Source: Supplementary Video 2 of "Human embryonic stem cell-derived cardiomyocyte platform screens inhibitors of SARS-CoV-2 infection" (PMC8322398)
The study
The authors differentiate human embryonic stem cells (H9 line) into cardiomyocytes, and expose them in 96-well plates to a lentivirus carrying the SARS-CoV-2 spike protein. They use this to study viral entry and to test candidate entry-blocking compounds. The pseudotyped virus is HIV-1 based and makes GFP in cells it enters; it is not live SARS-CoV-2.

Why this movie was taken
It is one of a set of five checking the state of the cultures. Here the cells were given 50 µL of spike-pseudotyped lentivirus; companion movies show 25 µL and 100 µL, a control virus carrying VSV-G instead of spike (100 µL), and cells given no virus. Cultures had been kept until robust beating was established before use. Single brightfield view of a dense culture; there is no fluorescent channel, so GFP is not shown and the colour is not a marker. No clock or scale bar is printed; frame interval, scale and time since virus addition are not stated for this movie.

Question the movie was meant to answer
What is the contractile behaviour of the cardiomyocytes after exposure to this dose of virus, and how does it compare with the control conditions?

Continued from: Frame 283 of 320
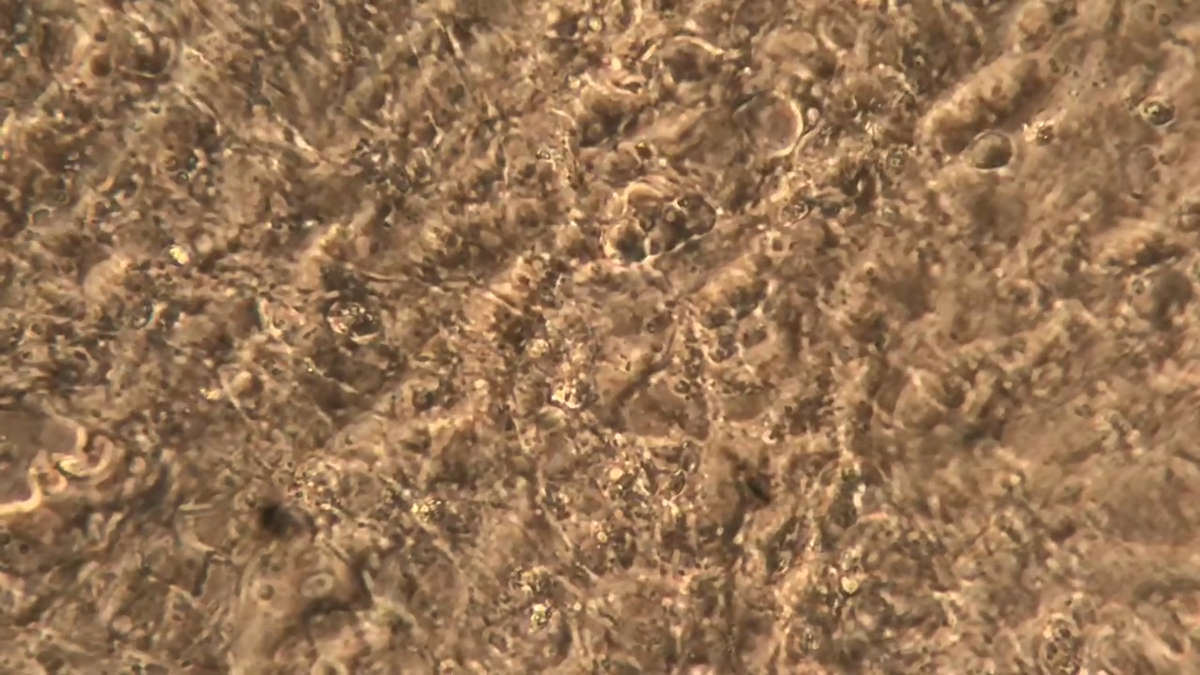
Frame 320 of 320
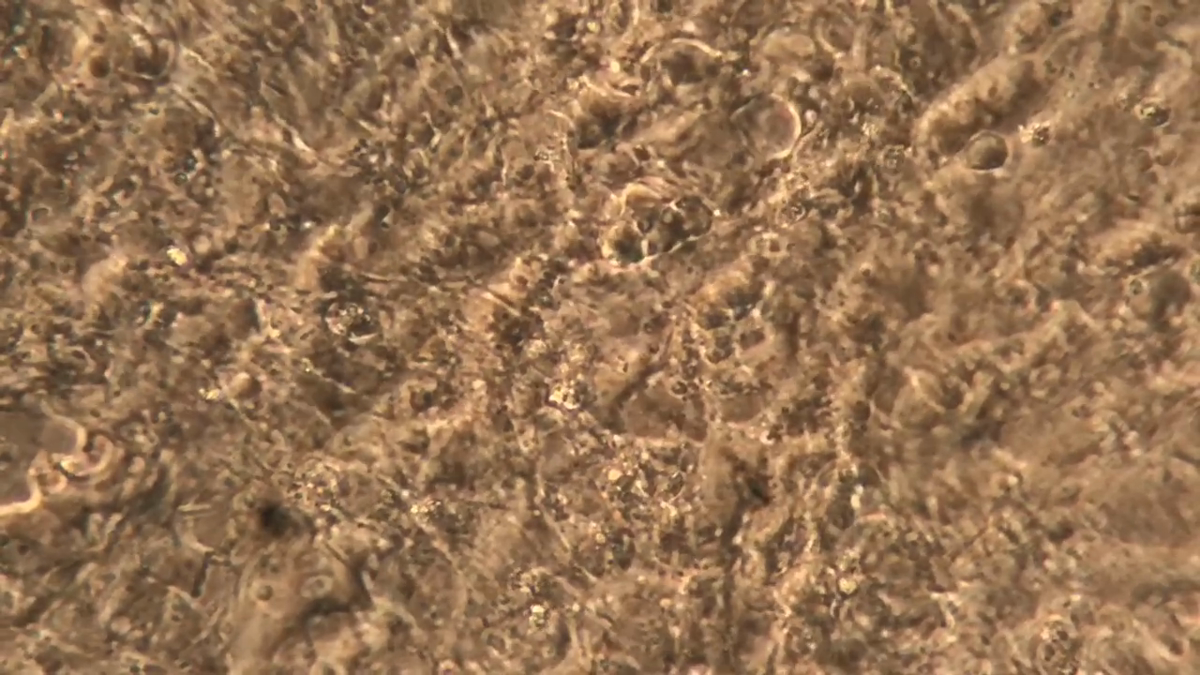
The cardiomyocytes are still beating as the recording ends, and the last frame catches the sheet partway through relaxation. The rounded cells beside the oblique ridge rest near their relaxed place for about three frames, are drawn quickly toward the middle of the sheet over the next three, and then start back. The whole field jolts sideways in the last two frames, which makes the start of this return look slower than it is.

This is about the thirty-fourth contraction, with no decline in excursion. Over the beats, the bright granular clump below the vesicle-filled cluster moves toward the margin side like the ridge, but less than half as far. The tissue between them must therefore be compressed as the ridge comes inward, so some of the shortening cells probably lie there, close to the ridge. The granule above the folded margin has already nearly completed its own return, as in earlier beats.

No obvious new rounding or detachment appears. This culture sustains rhythmic contraction after this dose of spike-pseudotyped virus, but the movie alone cannot show how many cells were infected, or whether rate and force match the no-virus and VSV-G controls.

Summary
These stem-cell-derived cardiomyocytes form a dense, attached sheet that beats spontaneously after addition of the spike-pseudotyped virus. In such cells, each depolarisation admits calcium, releases more from the sarcoplasmic reticulum and lets crossbridges shorten sarcomeres. Calcium removal and recoil of stretched matrix and neighbours then reset the tissue.

In the first beat, the folded-margin side began creeping outward by frame 3 while the ridge was still near rest. The ridge was pulled toward the middle by frame 5, peaked at frame 6, was returning at frame 8 and was nearly home at frame 10. The same path recurred in the cycles sampled around frames 67, 116, 170, 229, 283 and 320.

About 34 evenly spaced beats pass in the recording, one every 9.4 frames, with intervals of about 9 to 10 frames and none missed. The ridge excursion, about one-fifth of a rounded cell's width, is the same at the end as at the start. The sheet returned nearly to its starting place each time, without obvious contracture, detachment or new rounding.

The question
The movie answers the question partly. Cardiomyocytes in this field contract rhythmically and relax after the 50 µL dose: frames 5 to 10 show a first beat, and the later samples through frame 320 show that it repeats at a steady interval and excursion.

The companion movies show that every other condition also beats throughout. The interval is about 9.4 frames at 25 µL, 9.4 at 50 µL and 9.3 at 100 µL of spike virus, 10.0 with VSV-G virus and 10.6 with no virus. No dose of spike virus stops or visibly disrupts the rhythm. If all five share one frame interval, which is not stated, the spike wells beat about 12% more often than the untreated well. One field per condition, with no recording from before virus addition, cannot separate this from ordinary variation between wells or temperature, and it is not graded with dose.

Absolute beat rate is unknown, and displacement differs with the field chosen and is not a measure of force. Infected cells are not identified, so preserved beating could come largely from uninfected cells. Time since virus addition is also unknown, so delayed effects remain possible.

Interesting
First, the tissue above the folded margin leads the ridge by about one frame at the start of each beat and about two at its furthest point (seen in frames 3, 5, 116, 170, 229 and 283). It moves outward first and recovers first. I am confident of this lead, which recurs in every beat, but not of its cause. Excitation may travel from that side, or stronger cells there may shorten sooner; in similar sheets on rigid plastic, regions move in multiphasic ways despite identical action potentials [PMC9299844]. Fast voltage or calcium imaging with displacement mapping, before and after partial gap-junction block, would separate them.

Second, the margin, central and ridge regions all keep the same beat interval. This favours one rhythm shared by coupled cells over separate local rhythms, though its source may lie outside the field. Optical mapping could locate the earliest activation, and pacing could test entrainment.

Third, the vesicle-filled cluster keeps its shape through the beats and is moved somewhat less than half as far as the ridge. It may be degenerating or non-contractile cells carried passively. My confidence in its identity is low, and rounded, vesicle-like bodies also appear in the no-virus culture, so nothing ties it to virus. Viability dye, troponin staining, GFP imaging and counts across wells would test this.

